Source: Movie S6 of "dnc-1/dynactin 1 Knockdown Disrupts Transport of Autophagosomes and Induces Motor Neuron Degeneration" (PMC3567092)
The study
The authors use shRNA under the motor neuron-specific acr2 promoter to knock down dnc-1, the C. elegans homolog of human dynactin 1 (a component of the dynein/dynactin motor complex), and examine motor neurons, locomotion and the axonal transport of autophagosomes.

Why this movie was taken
It is the knockdown example of an in vivo transport assay; a separate movie shows a control(RNAi) worm. A live dnc-1(RNAi) worm, anaesthetised with levamisole on an agarose pad, is filmed by confocal microscopy in the ventral nerve cord. Green is GFP expressed together with the shRNA, showing the ventral motor neuron processes. Red is DsRed-tagged Lgg1 (ATG8 homolog), which is diffuse in the neurons and forms puncta when autophagosomes form. Single panel. The methods give 1 frame per second with a 63x objective; no clock is printed, and the worm's age and the direction of the cell body are not stated. Scale bar 10 µm.

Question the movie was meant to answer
How do the red Lgg1 puncta behave over time along the motor neuron processes, and do any of them change position?

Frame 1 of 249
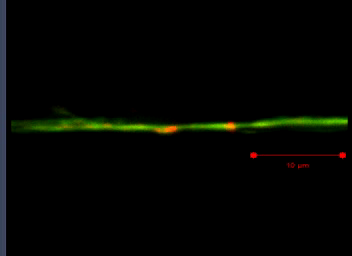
The ventral nerve cord carries bundled motor neuron processes, and these cells must clear worn organelles and protein from axons far from the soma. They do this partly by autophagy: Lgg1, the ATG8 homolog, is lipidated onto growing autophagosome membranes, so DsRed::Lgg1 shifts from a diffuse pool to puncta. In other neurons, autophagosomes form largely in the distal axon, and dynein, helped by dynactin, carries them along microtubules toward the cell body, where they mature and meet degradative lysosomes. Dynactin aids dynein's processivity and cargo attachment, so losing DNC-1 should weaken this retrograde traffic, while kinesins could still move cargo outward.

Here the GFP that accompanies the dnc-1 shRNA fills a continuous cord, with a faint side process leaving it, so the processes are not grossly broken in this stretch. Lgg1 is concentrated in two places about 7 µm apart: a compact spot about 1 µm across and an elongated body of roughly 2 to 2.5 µm, which is probably several clustered autophagosomes or autolysosomes, though aggregated reporter could look similar. Weaker Lgg1 patches lie along the cord beyond the elongated body. One frame cannot tell stalled cargo from moving cargo, and with the soma's direction unknown, any movement could not be called retrograde or anterograde.

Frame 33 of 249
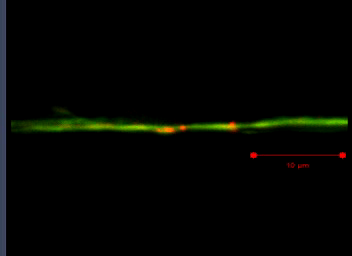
One Lgg1-positive organelle has pulled away from the elongated body, which supports the earlier guess that this body is a cluster of separate autophagosomes or autolysosomes rather than one solid aggregate. Its end lobe stretches out by about frame 6, stands apart as a small punctum by frame 12, creeps slightly further to about frame 23, then stays put through frame 33. It moves roughly 1 µm toward the compact spot, while the rest of the cluster and the GFP-filled processes hold position, so this is not the worm drifting.

Most images appear twice in the file, so at the stated one image per second a frame lasts about half a second. Most of the step then takes six or seven seconds, averaging near 0.1 µm/s, below the 0.46 µm/s of retrograde autophagic vesicles in rat optic nerve (PMC11134632). A brief motor pull that soon detaches, or a tug-of-war between residual dynein and kinesin, could explain this; fission of a larger organelle is also possible. The compact spot shifts and reshapes only slightly, suggesting tethered or stalled cargo. Beyond the cluster, one fainter Lgg1 spot begins to stretch away from it in the last few frames. So cargo can still move after dnc-1 knockdown, but so far not far.

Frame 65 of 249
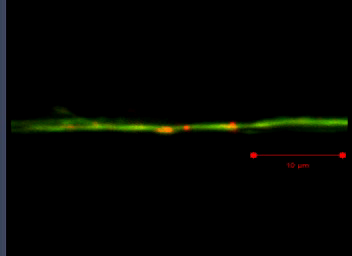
The freed Lgg1-positive organelle is still creeping the same way, away from the cluster and toward the compact spot. It gains only about 0.4 µm, mostly by frame 54, then holds almost still. At one image per second that is near 0.04 µm/s, a fraction of its first step and too slow for a sustained motor run. Since the cluster and the compact spot keep their places, the organelle itself is moving, not the worm.

A second, fainter Lgg1 organelle on the other side of the cluster is now travelling too. It emerges from a stretched patch, moves about 0.6 µm away from the cluster by frame 46, returns about 0.5 µm by frame 52, then goes out again by frame 60 and stays there. Weak Lgg1 signal remains where it started, so it may have separated from another organelle.

Two organelles on opposite sides of the cluster thus move in opposite directions, and one of them reverses twice. That fits brief motor engagements that keep failing, as expected if dynein lacks enough dynactin to stay on its microtubule, or opposed by kinesin. Crowding or slow diffusion within a confined stretch of axon could give similar wandering. The first organelle stays compact and separate, with no fusion or return to the cluster.

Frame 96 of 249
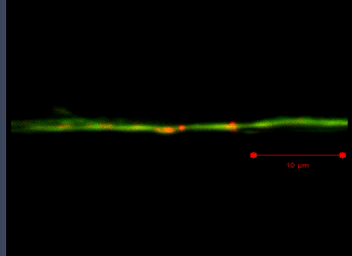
The freed Lgg1-positive organelle has reversed and is now heading back to the cluster it left. It barely moves until about frame 86, slips back slightly by frame 91, then covers roughly 0.3 µm by frame 96, for a net return of about 0.5 µm. The cluster and compact spot keep their places, so the organelle itself is moving. The return cancels the previous slow creep, which argues against a lasting directional bias.

At one image per second, the final step is about 0.1 µm/s, still slow for a sustained motor run. Back-and-forth movement fits residual dynein and kinesin competing on the same cargo, but an elastic tether to the cluster or confined diffusion is also plausible. The organelle now nearly touches the cluster but remains distinct, so no fusion is evident.

The fainter organelle beyond the cluster reverses as well. Within about two images after frame 67 its signal shifts roughly 1 µm back toward the cluster and joins the weak spot left there, forming one stretched patch. If this is one organelle, it moved at about 0.5 µm/s, a normal motor speed, though brightening of the spot left behind could exaggerate it. The faintest spot, farther out, drifts about 0.7 µm away from the cluster by frame 87.

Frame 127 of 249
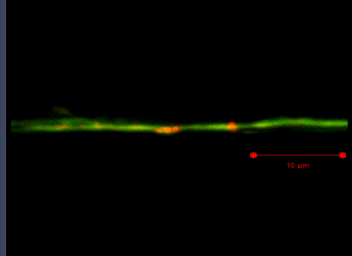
The freed Lgg1-positive organelle has nearly completed a round trip and now sits against the cluster it left. After a pause until about frame 111, it covers some 0.35 µm by frame 117, then slows as it makes contact, returning about 0.6 to 0.7 µm in all. At one image per second, the fastest step is near 0.12 µm/s. Cluster and compact spot barely shift, so the organelle moved within the axon. It remains a distinct lobe, which suggests docking or crowding rather than membrane fusion, though light microscopy cannot settle this.

Almost all of its outward travel is now undone. Motion occurs without net transport, as expected if residual dynein and kinesin trade brief pulls, or if a tether draws the organelle back.

Beyond the cluster, the stretched Lgg1 patch divides into two lobes by frame 112. The lobe farther from the cluster sharpens into a spot and moves out a further 0.4 µm or so by frame 127, while the other fades. The spot is now back near the position it held at frame 65, so this organelle too shuttles over about 1 µm of axon.

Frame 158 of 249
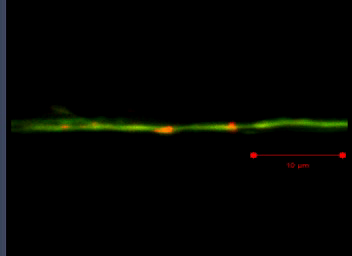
The Lgg1-positive organelle has gone fully back into the cluster it left, so none of its outward travel remains. It loses its gap by about frame 132, and the cluster's near end draws in by some 0.5 to 0.6 µm by frame 140, pushes out again by about 0.4 µm around frame 150, then retracts by frame 156, ending slightly inside its starting position. The cluster's far end and the compact spot stay put, so the axon is not contracting or drifting.

At one image per second these steps run near 0.1 µm/s. Short reversals like this fit weak, poorly sustained motor pulls or a tether to the cluster, and jostling in a crowded axon is also possible. The organelle can no longer be resolved, but the renewed extension favours overlap or docking over complete fusion, without proving it.

Beyond the cluster, the fainter spot that shuttled earlier drifts only about 0.3 µm farther away. The faintest spot sharpens and shifts about 0.4 µm toward the cluster after frame 152, perhaps a short pull or a local concentration of Lgg1.

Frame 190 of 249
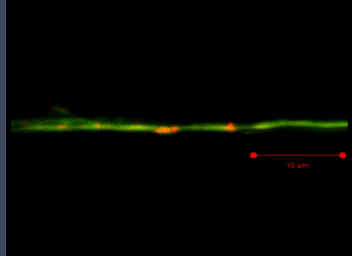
The Lgg1-positive organelle, or another from the same cluster, is coming out again on the side facing the compact spot, so the round trip is starting over. The cluster's near end extends about 0.2 µm by frame 163 and 0.4 µm by frame 169, then stalls, while a constriction deepens until a distinct punctum sits just beside the cluster at frame 190. If this is the same organelle, its re-emergence favours docking or overlap over complete fusion; budding of a new piece remains possible.

At one image per second, the early step is about 0.07 µm/s and soon stalls, a weaker repeat of the first excursion. Reusing the same short stretch of axon probably reflects motor pulls that repeatedly fail to become a run, or motion within a tether's reach. The compact spot stays in place, but its two lobes separate more clearly, so it too may hold more than one organelle. Beyond the cluster, the two fainter spots each shift about 0.4 µm in opposite directions, one toward the cluster around frame 166 and the other away from it by frame 171, and then stop. Neighbouring cargo in the same cord is therefore not being carried together.

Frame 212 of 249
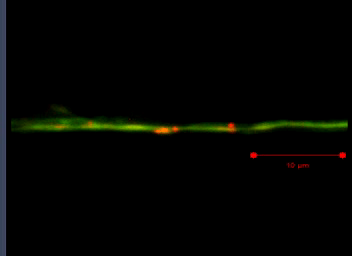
The fainter Lgg1-positive organelle beyond the cluster makes its clearest move yet. After frame 192 it travels about 1.3 µm away from the cluster by frame 202, then slips back about 0.4 µm and stalls. At one image per second it averages 0.2 to 0.3 µm/s and briefly nears 0.4 µm/s, close to the 0.46 µm/s of retrograde autophagic vesicles in rat optic nerve (PMC11134632). The cluster barely shifts meanwhile, so the organelle is not being carried by the worm.

Speed this high favours a motor over confined diffusion. What fails here is the length of the run, as expected if a motor engages and soon lets go, although the direction of the soma is unknown and kinesin could be the motor. The first punctum stays parked beside the cluster, slightly better separated.

The compact spot stays in place, but one lobe rounds up while the other dims and flattens along the cord. They are probably two stalled organelles, perhaps in neighbouring processes. GFP dims in the same stretch while holding steady on the far side of the cluster, so focus loss probably explains part of the dimming.

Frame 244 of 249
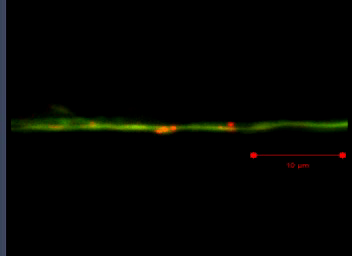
The Lgg1-positive organelles remain confined to short stretches of axon as the movie nears its end. The first punctum stays beside its cluster until about frame 228, slips back some 0.2 µm to close the gap by frame 233, then moves out slightly by frame 239, ending only about 0.2 µm closer to the cluster. Its separate lobe reappears after contact, which again favours docking or a tether over completed fusion. The fainter organelle beyond the cluster swings back and forth by about 0.4 µm with little net gain, so its fast step did not become a longer run. The faintest spot drifts about 0.3 µm farther out.

The rounded lobe of the compact spot holds still. The flattened Lgg1 signal beside it now ends in a small separate spot, about 1.2 µm from the rounded lobe on the side facing the cluster, so it probably includes another stalled organelle or a tubular compartment. This end of the cord keeps losing GFP, so partial defocus limits what can be read from brightness here.

Across about two minutes at one image per second, these organelles wobble and reverse without sustained transport. That fits motor pulls failing without enough dynactin, but tethering or crowding could limit them too, and attributing it to dnc-1 knockdown requires the control movie.

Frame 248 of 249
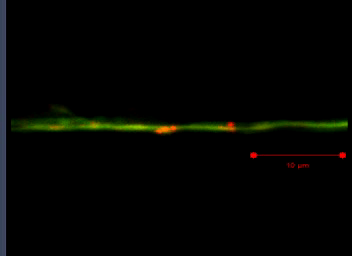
The Lgg1-positive organelles stay paused over these last four frames, about two seconds at one image per second. The first punctum still sits against its cluster, the compact spot keeps its rounded lobe and flattened neighbour, and the fainter patches beyond the cluster change only within frame-to-frame flicker.

So short a pause says little alone, since even well-transported autophagosomes stop at times. It does mean that the first punctum's latest move outward had not turned into a run by the end. The main cluster and the compact spot have kept their places throughout, while the mobile puncta made only short excursions of about 1.3 µm or less before stopping or reversing. The GFP-filled processes can still be followed along the whole cord, although the stretch past the compact spot has dimmed by roughly half, probably through loss of focus, so visible axon breakage does not explain the stalling here. Poorly sustained dynein pulls after dnc-1 knockdown remain a likely cause, but tethering or crowding is not excluded.

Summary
Motor neurons make autophagosomes in their axons, and dynein with dynactin normally carries this cargo along microtubules toward the soma. In this dnc-1 knockdown worm, DsRed::Lgg1 marks a cluster and a compact spot about 7 µm apart, plus fainter spots. The file shows most images twice, so at one image per second it covers about two minutes. One punctum leaves the cluster by about 6 s and has moved roughly 1.3 µm at 31 s (frame 65). It reverses by 46 s, touches the cluster near 61 s and cannot be resolved from it at 76 s. A punctum emerges again by 91 s, then retreats, re-emerges and stays beside the cluster to the end. A fainter spot on the other side shuttles over 1 to 1.3 µm several times; its clearest step, near 97 s, is over half undone by 119 s. The cluster and compact spot hold their places. The main punctum averages about 0.1 µm/s when it moves, and the fainter spot briefly nears 0.4 µm/s, but no movement becomes a sustained run. Motor pulls that soon fail are the likely reason, although tethering or crowding could also limit travel.

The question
Some Lgg1 puncta do change position, but only over short distances and without lasting net transport. Frames 1 and 65 show one separating from the cluster, frame 158 shows it merged at this resolution, and frames 212 and 248 show a punctum beside the cluster again. The fainter spot's excursions appear in frames 33, 65, 96, 127 and 212. The movie answers the descriptive question clearly for the bright puncta, and less firmly for the faint ones, which overlap and fluctuate in brightness. In the control movie of the same assay and length, one punctum travels about 9 µm in a minute, with pauses and a reversal. Pausing and reversing are therefore not special to the knockdown; the lack of long net travel is what differs. One worm of each kind cannot prove the cause, and direction relative to the soma is not shown here.

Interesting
First, a punctum leaves and rejoins the same cluster (frames 65, 158, 212). This could mean docking or an elastic tether without full fusion. Its successive steps tend to keep direction for a second or two, unlike the jitter of the compact spot, which slightly favours pulling over free diffusion. I am moderately sure of the excursions, but not that it is the same organelle. Photoconvertible Lgg1 and a lysosome marker, such as LMP-1, would test identity and fusion.

Second, the compact spot resolves into two lobes lying across the cord (frames 212, 248). They may be stalled organelles in neighbouring axons, suggesting a shared obstacle or a synaptic site. My confidence is low to moderate, since this end of the cord shifts sideways and loses much of its GFP, probably by leaving focus. Single-neuron labelling with a synaptic vesicle marker would test this.

Third, the cluster bulges at the edge of the cord and overlaps GFP, while the mobile punctum shows little GFP. The cluster may fill a local axonal swelling; axonal spheroids holding autophagosomes and damaged mitochondria are known in dnc-1 knockdown worms (PMC6626054). My confidence is low, because blur mixes nearby signals. A membrane marker with electron microscopy, compared with control worms, would test it.

